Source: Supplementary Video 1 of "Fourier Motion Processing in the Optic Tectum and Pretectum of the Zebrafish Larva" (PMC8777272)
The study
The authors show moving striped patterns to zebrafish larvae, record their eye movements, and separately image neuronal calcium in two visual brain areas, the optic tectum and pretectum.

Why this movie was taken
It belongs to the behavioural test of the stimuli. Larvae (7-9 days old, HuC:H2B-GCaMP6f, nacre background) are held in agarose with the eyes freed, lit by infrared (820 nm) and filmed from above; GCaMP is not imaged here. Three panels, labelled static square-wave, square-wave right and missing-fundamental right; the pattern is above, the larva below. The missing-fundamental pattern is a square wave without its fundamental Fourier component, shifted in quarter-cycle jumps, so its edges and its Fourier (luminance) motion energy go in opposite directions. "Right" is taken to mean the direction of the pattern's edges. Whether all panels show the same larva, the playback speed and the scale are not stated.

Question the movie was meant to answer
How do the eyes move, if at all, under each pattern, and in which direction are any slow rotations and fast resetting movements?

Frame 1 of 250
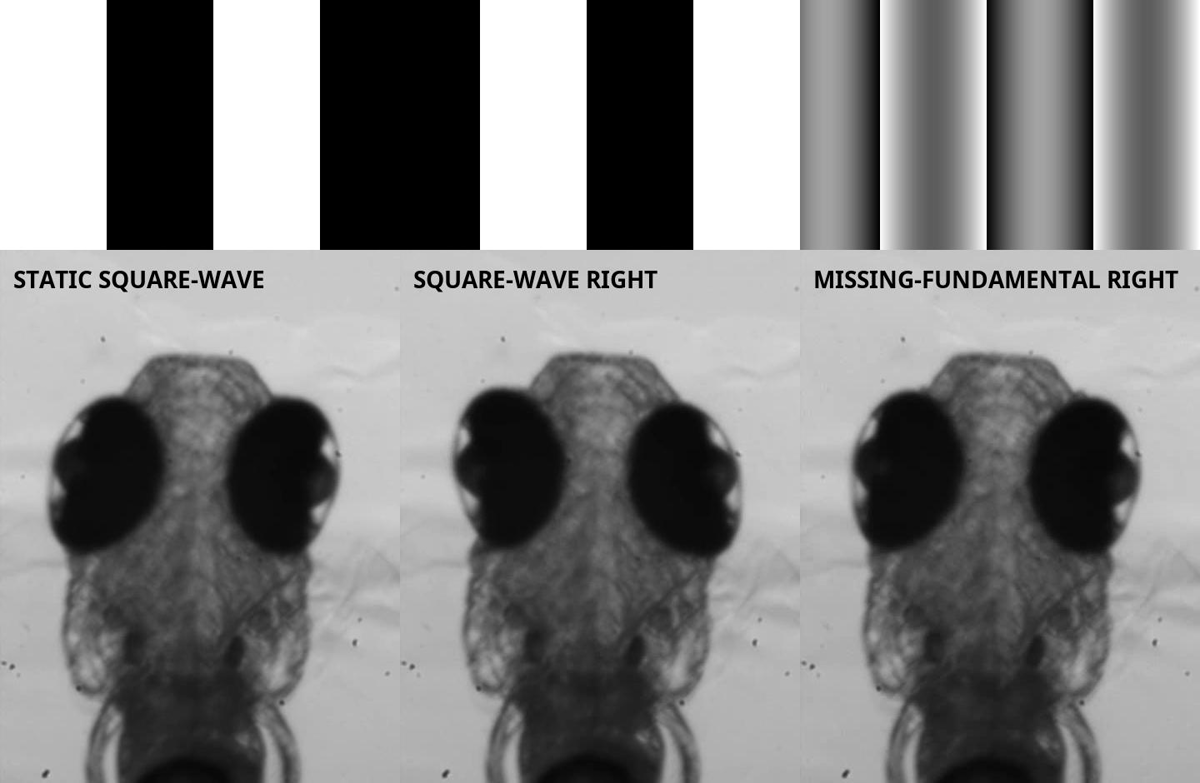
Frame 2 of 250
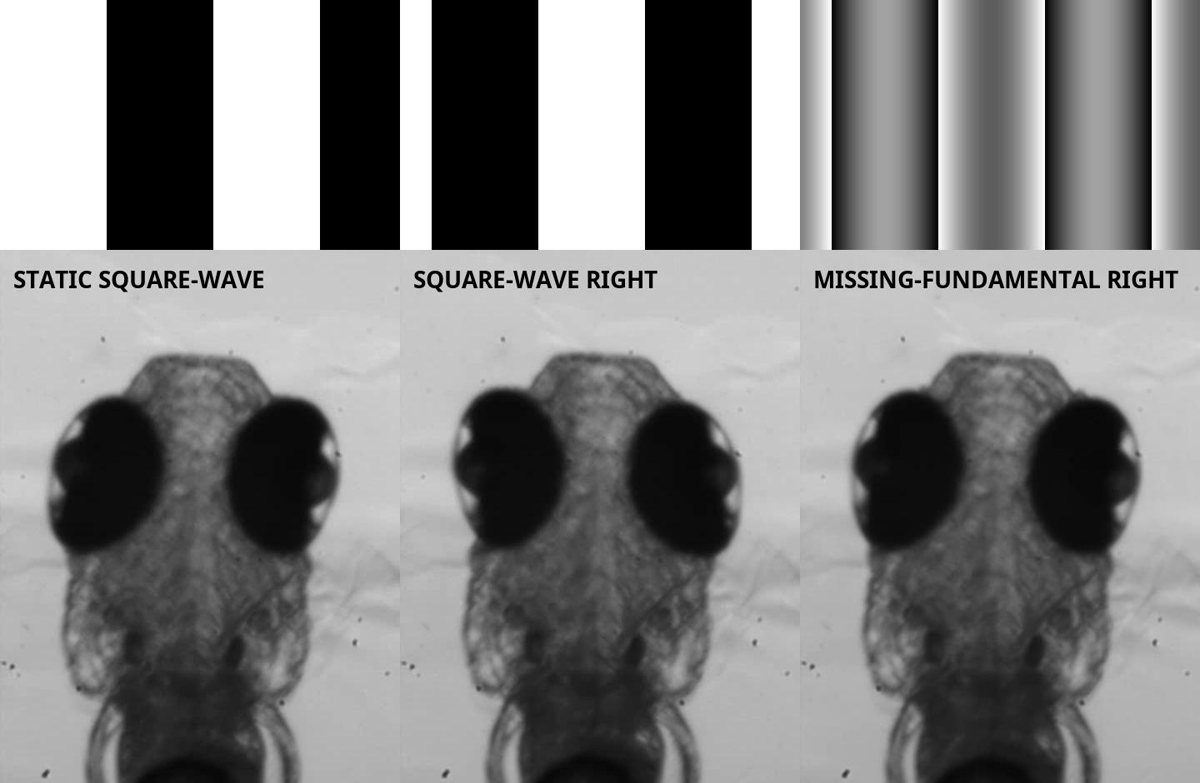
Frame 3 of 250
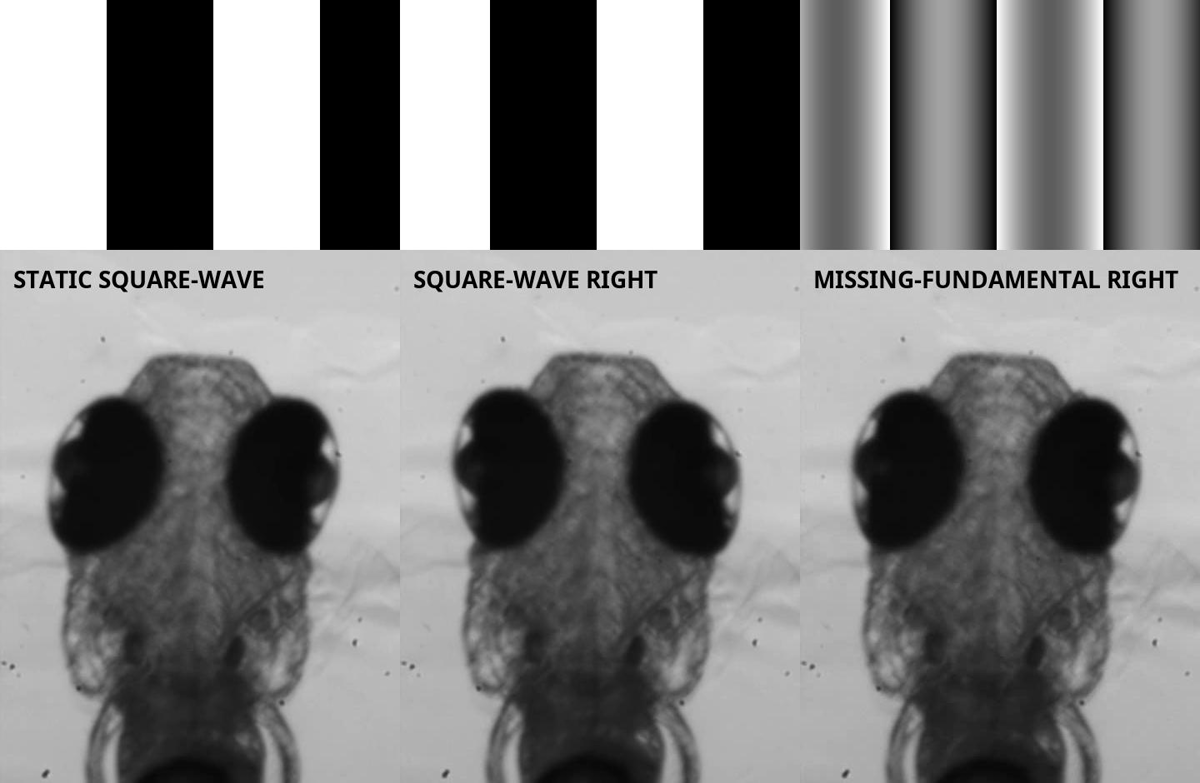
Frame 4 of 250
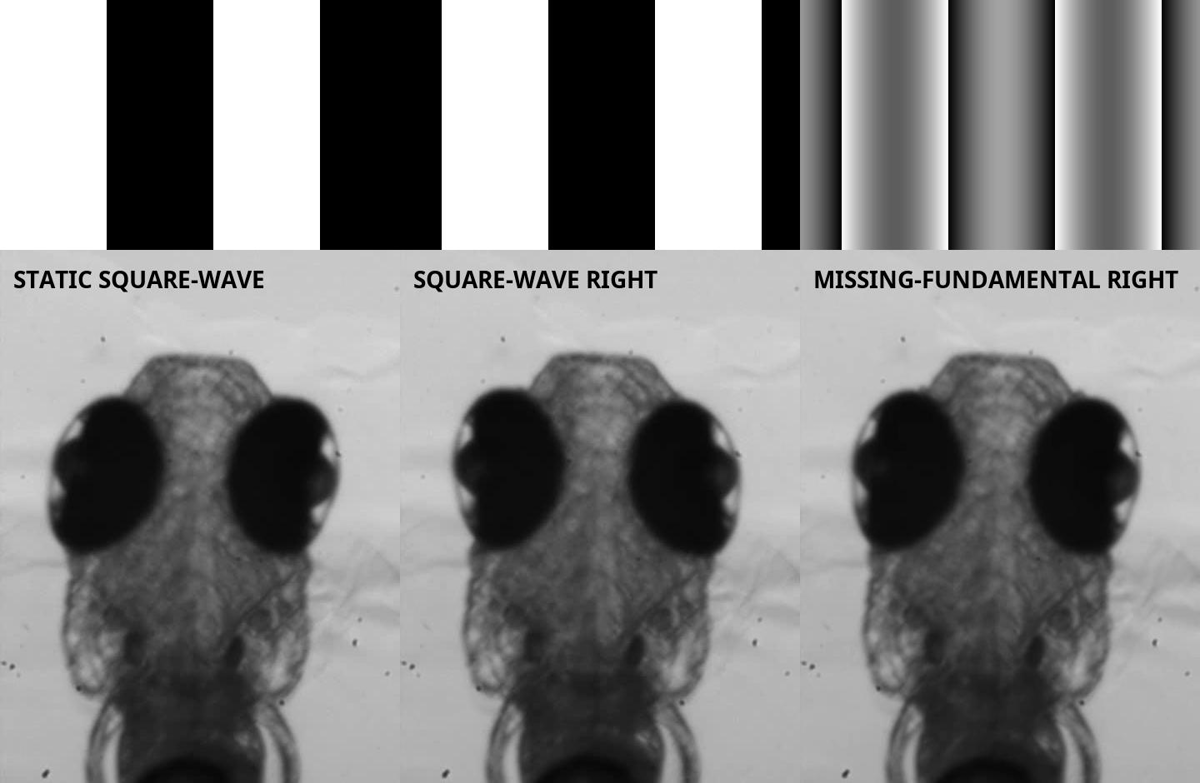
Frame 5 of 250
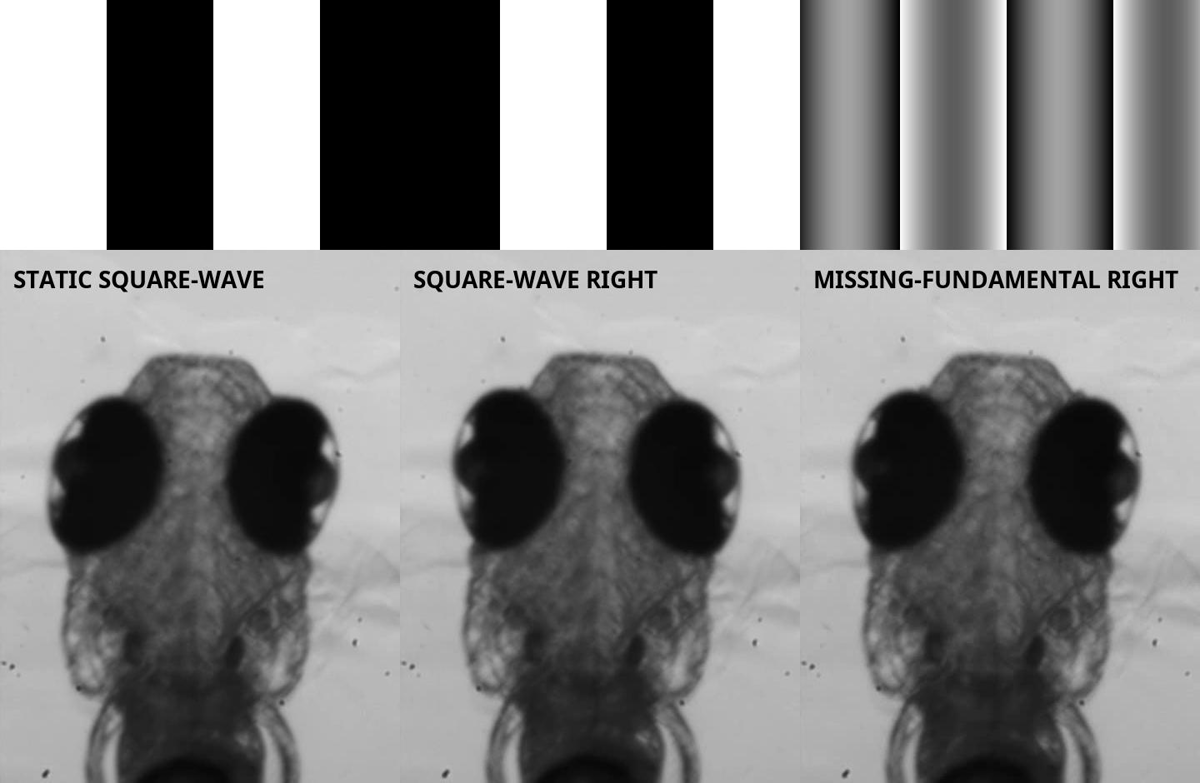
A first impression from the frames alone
Square-wave slow phases slow much more than the measured gaze-holding drift can explain. Seen: each square-wave slow phase falls from about 1.5-2 degrees per frame to a few tenths, although the grating speed is constant. The notes proposed integrator leak and elastic load. The static eyes, however, hold left and right postures with drift mostly below 0.1 degree per frame, often in opposite senses in the two eyes. At postures both panels share, a leak that small cannot remove more than a degree per frame. Inference: visual drive may fade with eccentricity or with time after each reset, or a mechanical limit may act only at the extreme rightward postures that the static eyes do not clearly reach.

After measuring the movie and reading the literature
Tracking eye movements slow before each reset
In one zebrafish larva watching moving stripes, each of nine slow eye turns started fast and then slowed in both eyes, and the steadiness of the eyes before still stripes cannot tell us why, because still stripes themselves help hold the eyes in place.

What is missing comes first: this larva was not filmed in darkness or with the grating blanked mid-phase, so the cause of the slowing cannot be settled from this movie.

What is seen is firm. I tracked all six eyes. Under the rightward square wave, speed falls from the first to the last third in 9 of 9 slow phases in each eye, one of them only slightly. Full slow phases begin near 1.7 (left) and 1.4 deg/frame (right) and decay with a time constant of 13-15 frames. Display steps are uniform and the head is still. Over 8 static fixations, median drift is about 0.04 deg/frame; at matched positions the left eye moves 1.21 with the moving grating and 0.02 with the still one.

The first reader concluded that leak is too small. The arithmetic holds, but the control does not. A still grating is a visual anchor: drift makes retinal slip, and the optokinetic loop opposes it. Published work says stationary gratings minimise the leak (PMC6910917), that larval fixations are leakier in the dark (PMC3937552), and that dark drift decays in 1.8-3.8 s (PMC5050213). The source paper's Figure 1B shows a black-screen trace drifting far more than the static one. If a movie frame is about 0.23 s, an inference, the slow phases decay in about 3 s.

A mechanical stop fails for the right eye: it slows at -3 to -5 deg but sits at -7 to -15 in the other panels.

Several results count against leak as the whole answer. Speed-position slopes are flatter under the missing fundamental in 17 of 18 eye-cycles, so one fixed leak with constant drive fails. Time since reset predicts speed as well as position or slightly better once each cycle has its own drive. The two small resets, which I first read as favouring position, do not: the two eyes disagree, and my left-eye start speeds had skipped the first fast frames. Static drift is centripetal in only 9 of 16 eye-fixations. Figure 1B's dark drift may be slower than 3 s, and its fish is unknown.

Verdict: the observation is confirmed in one larva. Its interpretation is partly right: something beyond a fixed leak may act, but static drift does not show it. A visually masked leak as a substantial contributor is about 50% likely; drive fading with time is the main rival at about 25%. The curved waveform and a dark example are plotted in Figure 1B, undiscussed. Stopping the grating while leaving it visible would repeat the confound; blanking it would not.

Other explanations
1. Visual or premotor drive fades with time since reset: about 25% as main cause, and likely a partner to leak. For: held-out errors above and the right eye after the second small reset, which starts fast at +5.6 deg. Against: the left eye after both small resets is slower than full slow phases at matched position although less time has passed; with one drive for all cycles, position does better in the left eye (0.183 v 0.222), time in the right (0.161 v 0.124). The small resets are the last two and drive declines over the clip, so n = 2 is confounded.
2. Drive fading with eccentricity, or another position nonlinearity: about 17%; not separable from leak here.
3. Mechanical stop at extreme right: under 3% for the right eye, about 5% for the left. The right eye slows at -3 to -5 deg but sits at -7 to -15 in other panels. The left eye reaches -24 in square-wave, -22 in static and about -24 to -25 in missing-fundamental, so its last degrees are less clear.
4. Post-saccadic slide: contributes to the first frames only; static slides total about 1 deg, v 15-25 deg curves; slopes skip 3 frames. About 1% as main cause.
5. Tracking, head motion or playback artefact: under 2%.

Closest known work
Nearest: PMC6910917 (passages opened): larval optokinetic adaptation over minutes, dark slow-phase velocity regressed on eye position, and the statement that stationary gratings minimise the leak because optokinesis stabilises gaze. Same: why the static control fails. Differs: minutes-long adaptation, not slowing inside one slow phase.
PMC5050213 (passages opened): centripetal dark drift, 1.8 s nasal-to-temporal and 3.8 s temporal-to-nasal, leaky integrator model. Same: leak of similar inferred size. Differs: no optokinetic drive.
PMC3937552 (passages opened): leakier fixations in dark than low light; plant term 200 ms.
PMC13091498 (passages opened): vertical optokinesis plateaus under constant motion and drifts back in pauses.
PMC6936144 (passages opened): position and velocity coding.
Left as new: only the measured within-slow-phase curve and its flatter form under the missing fundamental in one larva; I found no opened paper that measures it.

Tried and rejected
Duplicate frames, head motion, uneven display steps, threshold dependence: rejected. Mechanical stop: rejected for the right eye. One fixed leak with constant drive in all panels: rejected. Small resets as proof of position dependence: withdrawn. Position v time since reset: unresolved. Centripetal static drift as a sign of leak: 9 of 16, no support. Exponential fits to nearly straight segments hit the 300-frame bound and are not interpreted.

